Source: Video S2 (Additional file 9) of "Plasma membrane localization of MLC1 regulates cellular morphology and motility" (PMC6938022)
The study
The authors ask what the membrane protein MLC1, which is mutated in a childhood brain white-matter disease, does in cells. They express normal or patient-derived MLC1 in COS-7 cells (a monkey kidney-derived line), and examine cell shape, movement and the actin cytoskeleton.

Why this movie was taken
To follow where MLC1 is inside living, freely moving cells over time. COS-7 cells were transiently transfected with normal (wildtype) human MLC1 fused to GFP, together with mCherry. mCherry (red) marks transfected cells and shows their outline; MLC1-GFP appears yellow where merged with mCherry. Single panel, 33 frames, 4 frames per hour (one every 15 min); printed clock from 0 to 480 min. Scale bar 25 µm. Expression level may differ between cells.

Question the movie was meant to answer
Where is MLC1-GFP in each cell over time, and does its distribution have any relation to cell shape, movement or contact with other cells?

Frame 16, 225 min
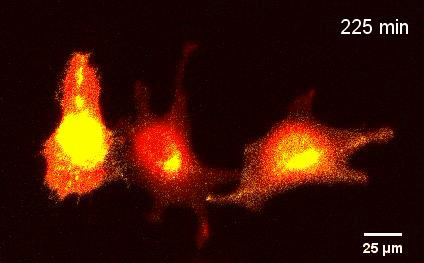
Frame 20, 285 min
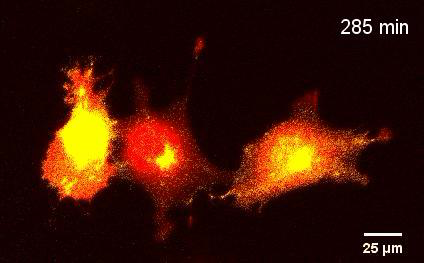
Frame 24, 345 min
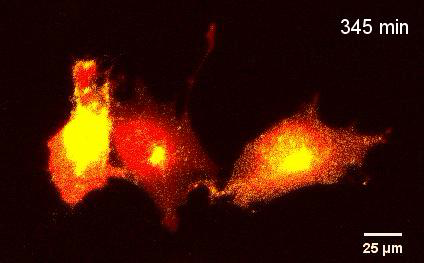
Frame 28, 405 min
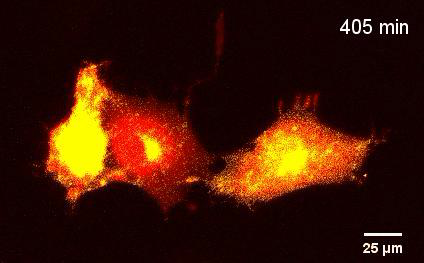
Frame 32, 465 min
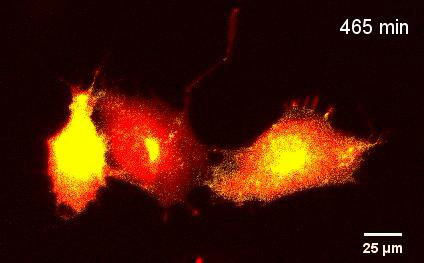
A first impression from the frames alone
One cell has two kinds of thin process: MLC1-poor with cytoplasm and MLC1-rich with little cytoplasm. Seen: the branched cell's small upper process stays mCherry-filled and MLC1-poor from about 225 min while MLC1-GFP spreads over most of the body. As that region withdraws, a row of roughly parallel, fairly evenly spaced spikes remains from 390 min, with mCherry but little MLC1-GFP. The rear foot's threads (285-345 min) and the threads at the opposite point (420-480 min) are MLC1-rich with little mCherry. Inference: surface-to-volume ratio explains MLC1-rich threads but does not easily explain MLC1-poor spikes of similar width on the same cell. MLC1 could be excluded from actin-bundle-rich projections, or fail to reach this flank. This weakens the passive-membrane explanation favoured in the summary.

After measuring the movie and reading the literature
One cell's spikes differ in membrane protein content
In one moving cell, short spikes on its upper side carry about a third as much of the membrane protein MLC1, relative to a cytoplasm dye, as thin threads at its rear and pointed end, while holding about the same amount of dye; part of this fits a side of the cell that is poorer in MLC1, and the rest is unexplained.

Decisive tests are missing: this movie has no membrane reference and no actin marker, process widths are unresolved, and no other opened movie has the second colour. Everything below concerns one cell.

That cell does carry thin processes of unequal MLC1 content. Twenty of 20 spike readings on its upper flank have a green-to-red ratio of 0.06-0.18, whereas right-tip threads have 0.25-0.42 in 6 of 6 frames and the rear thread 0.37-0.48 in 5 of 5. A simulated JPEG compression does not create such a deficit, and some of the spikes appear in the published still.

The sharper claims fail. Threads are not poor in cytoplasm marker: red per length overlaps with the spikes, although the rear thread lies along a neighbouring cell and some GFP may leak into red. Nor are there two clean kinds: one flank spike at 465 min reaches 0.37, a blob-tipped one at 375 min 0.21, and faint MLC1-poor strands lie beside the rich tip threads. Even spacing and width rest on coarse colour information.

The best-supported cause is a polarised cell. The upper rim is the MLC1-poorest of four rim sectors in 22 of 22 frames. The process from which the spikes derive was already poor at 165 min, and its tips stay in place while the body margin advances towards them. The paper reports polarised surface MLC1 in fixed cells.

One measurement goes against this as the full answer. At matched red, the spikes are lower than even that poor rim in 7 of 7 frames, green 4.6-10.0 against 13.6-21.3. Intracellular MLC1 in the rim, volume-to-surface differences, focus or the display's handling of dim green could supply the remainder; none was separated. I therefore lower the flank explanation to 0.45 and leave the passive-membrane question open.

Exclusion from actin-bundle processes is not established and looks unlikely, because the paper's stills show MLC1 in phalloidin-positive filopodia. The nearest outside work that I opened shows depletion from filopodia for Piezo1, with a membrane reference.

What remains is modest. The authors say that reduced surface MLC1 does not give developed filopodia, yet this poor flank keeps spikes for over an hour. If they are anchored remnants rather than new filopodia, which is inference, there is no conflict. A far-red membrane marker would decide.

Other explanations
1. Volume/surface, focus and display effects (about 0.3). For: in the middle cell's long process the swollen tip is poorer than its stalk, 5 of 5 frames; green falls faster in dim areas. Against: red per length is alike in spikes and threads; widths unresolved.
2. Exclusion of MLC1 from, or slow exchange into, these spikes (about 0.12). For: spikes below the neighbouring rim in 7 of 7 frames. Against: the paper's stills show MLC1 in phalloidin-positive filopodia (Figs 1a, 2a, S1C, S2A); a flank spike is MLC1-rich. Actin was not imaged here.
3. Contact enrichment as the main cause of rich threads (about 0.08). For: the rear thread runs along the middle cell; authors report translocation to contact. Against: tip threads at a free edge are also rich.
4. Pure compression artefact for the low ratio (below 0.05): against, simulation and Fig. 4f. It does affect spacing and width.

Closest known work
PMC6938022 (source; opened): same movie, polarised MLC1 and MLC1-positive filopodia. Differs: it links low surface MLC1 with absent filopodia, whereas this flank keeps spikes.
PMC9719557 (passages opened; nearest outside paper): Piezo1 depleted from filopodia against a membrane marker (sorting value 0.027), D2R and TREK1 enriched. Same kind of question, with a proper reference and many filopodia; different protein, and the passages read do not compare process types on one cell. Left as new: only the unexplained MLC1 contrast between processes of one cell.
PMC9950420 and PMC10120322 (search entries only): tetraspanins in retraction fibres and migrasomes.
PMC8633789 (search entry only): MLC1 topology and trimers.

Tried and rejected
Block-grain analysis: ratio tracks graininess (r about 0.9), but graininess is itself green signal, so it cannot separate artefact from biology. Macroblock-boundary jumps: no clear loss. Widths of spikes against threads: limited by colour resolution (tip threads red 5.5-8.7 px, green 2.6-3.5 px). Whether GFP was coloured pure green or yellow: not separable in simulation, so red in the threads may include some GFP. First angular rim test was confounded by thickness and included the spike area; replaced by the edge-distance test, which supports a poor flank but also shows that the flank alone does not explain the spikes.

